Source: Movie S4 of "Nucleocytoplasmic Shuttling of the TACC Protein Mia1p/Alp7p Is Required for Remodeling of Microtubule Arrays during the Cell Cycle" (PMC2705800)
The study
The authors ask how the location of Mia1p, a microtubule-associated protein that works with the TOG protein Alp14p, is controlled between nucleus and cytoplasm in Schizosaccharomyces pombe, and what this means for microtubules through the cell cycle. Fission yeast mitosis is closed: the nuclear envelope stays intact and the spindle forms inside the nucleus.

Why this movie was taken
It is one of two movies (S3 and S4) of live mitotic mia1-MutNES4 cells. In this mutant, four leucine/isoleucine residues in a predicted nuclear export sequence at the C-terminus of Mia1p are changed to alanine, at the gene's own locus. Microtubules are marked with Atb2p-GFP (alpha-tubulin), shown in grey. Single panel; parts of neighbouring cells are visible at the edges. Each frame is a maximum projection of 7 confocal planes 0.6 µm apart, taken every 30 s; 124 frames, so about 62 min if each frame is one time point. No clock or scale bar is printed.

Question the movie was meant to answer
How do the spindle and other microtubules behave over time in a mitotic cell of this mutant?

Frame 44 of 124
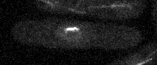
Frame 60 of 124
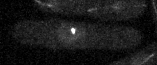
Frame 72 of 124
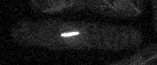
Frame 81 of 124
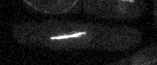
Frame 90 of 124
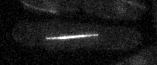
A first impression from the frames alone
Spindle collapses to a clump under 1 µm, regains polymer and goes straight into long elongation. Frames show the bar part into rod and bead (50), collapse (57–60), thicken while still short (64–67), then become a thick straight bar (71–72) that never fails again. Polymer recovers before length does. The switch from fragile to load-bearing takes only minutes, after about 30 min of failures. Inference: the trigger may be a cell-cycle change at anaphase onset (lower Cdk1, stronger Ase1/Klp9 overlap) that bypasses a pre-anaphase growth defect, rather than chance recovery. Chromosomes and checkpoint state are unlabelled.

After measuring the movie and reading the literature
Collapsed spindle regrows straight into long elongation
In one of two filmed fission yeast mutant cells, a spindle that had failed for about half an hour shrank to a dot, then regained microtubules and lengthened steadily to full size without the usual pause; why it recovered was not tested.

Untested first: the movie carries only tubulin, so whether cyclin fell before regrowth, where the poles were, and whether Ase1 or Klp9 arrived cannot be known. Lasting recovery is seen in 1 of 2 filmed mitotic mutant cells, and in 1 of 3 regrowth episodes.

What is seen. The cell starts with a bent, multi-armed spindle, later a short bar at one side of the nucleus. Its signal declines for half an hour and it breaks repeatedly. By frames 57–62 it is a dot, 7 pixels across by threshold and about 4 after modelling blur and clipping, perhaps 0.4–0.9 µm. From frame 63 it brightens and becomes a turning stub; from frame 69 it lengthens without pause to about 92 pixels. No frames are repeated and whole-cell brightness is nearly steady.

One claim fails: signal and length leave baseline at the same frame, 64, so 'polymer before length' is not supported. A feature the first reader missed is the absent plateau. Wild-type spindles hold at about 2–2.5 µm before anaphase. Here early growth, 2.14 pixels per frame, is about as fast as later growth, 1.77–2.07; a second fit gives less even rates, 1.36–2.55, but no pause. This comparison needs no scale. The match to the paper's 0.45 µm/min does, and the scale came from that figure, so it is not independent.

What counts against. S3 also collapses and regrows about twofold, then fails again; its second regrowth is cut off by the end. Regrowth is therefore not itself the switch. Nuclear haze did not rise during collapse. Tilt may exaggerate the shortness.

The paper reports breakage in both movies and slow elongation. Fig 3E begins at about 3 µm, leaving out collapse and regrowth; its curve resembles this cell but starts more slowly, so identity is unproven.

The nearest opened paper is PMC8205488: monopolar cut7-24 spindles slip into anaphase, lose cyclin B and polymerise long Klp9/Ase1 bundles, even without alp7 or alp14. What is left as new is one TACC-mutant spindle that had been a bar, collapsed, and became long and bipolar-looking without the pause. I give the anaphase-state reading 0.5, chance recovery 0.33, delayed pole separation 0.12 and artefact 0.05. The trigger proposed by the first reader is plausible but undecided. The deciding test is cyclin B and pole markers in many such cells. The older alp7 paper could not be opened.

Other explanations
(1) Chance recovery of a dynamic short spindle, with anaphase following once it held and satisfied the checkpoint: about 0.33. For: the failed S3 regrowth; TOG-deficient spindles 'breathe' and collapse (PMC6834199); the paper argues the checkpoint helps correct these cells. Against: no pause at 2–3 µm, although correction at a shorter length would leave none.
(2) Delayed pole separation, the clump being a monopole and frames 63–70 late bipolarisation running into anaphase: about 0.12 as a full alternative. For: off-centre clump moving about 4 px inward over frames 60–70. Against: a 12–14 px bar existed before. Poles unlabelled.
(3) Tilt, focus or clipping: about 0.05. For: fast axis turning, clipped pixels, and a maximum projection under-counts a vertical rod. Against: short for about 10 frames through seven planes, steady cell signal.

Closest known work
PMC8205488 (opened), nearest. Same: stuck spindles enter anaphase through a leaky checkpoint, shown by Cdc13 loss, then grow long Klp9/Ase1 bundles; alp7 or alp14 deletion still allows long bundles and often restores bipolarity in cut7-24. Differs: kinesin-5 mutant at 37 °C whose analysed spindles stay monopolar. Left as new: one TACC NES-mutant spindle that had been a bar, collapsed to a dot, then became a long bipolar-looking spindle with no metaphase-length pause.
PMC6834199 (opened): alp14 dis1 short spindles breathe or collapse; outcome stressed is 'cut'.
PMC6826280 (opened): CLASP mutant metaphase collapse; most peg1 cells never start anaphase elongation.
PMC6468777 (opened): wild-type total spindle polymer is constant through mitosis; here apparent signal rises several-fold.
PMC2953530 (opened): mitotic delay without a spindle is temporary; no spindle regrowth in the passages read.
PMC6325904 (opened): alp7, alp14 or dis1 loss rescues cut7-22.
PMC6517423 (opened, passages): Klp9, Ase1, Cut7 in anaphase B. PMC9018073: abstract only. Sato 2004 (PMC379260), the obvious alp7 precedent, could not be opened.

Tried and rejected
Duplicates or splices: none. Bleaching or brightening: neighbour and whole-cell signal change slowly and far less than the spindle. Polymer-before-length: same onset frame, dropped. Haze beside the spindle seemed to rise at 57–60; a fixed nuclear disc showed no rise, so tubulin release was dropped. Metaphase plateau: none in S4; the same kind of length measure does find slow growth in S3, about 30 to 39 px over frames 55–88. Agreement with the paper's 0.45 µm/min as independent support: dropped, because the scale came from that figure. Wild-type mitotic control: none. Threshold lengths at frame 1 of S4 and in some early S3 frames include other objects and were ignored. Threshold dependence of the frame-64 onset was not tested.

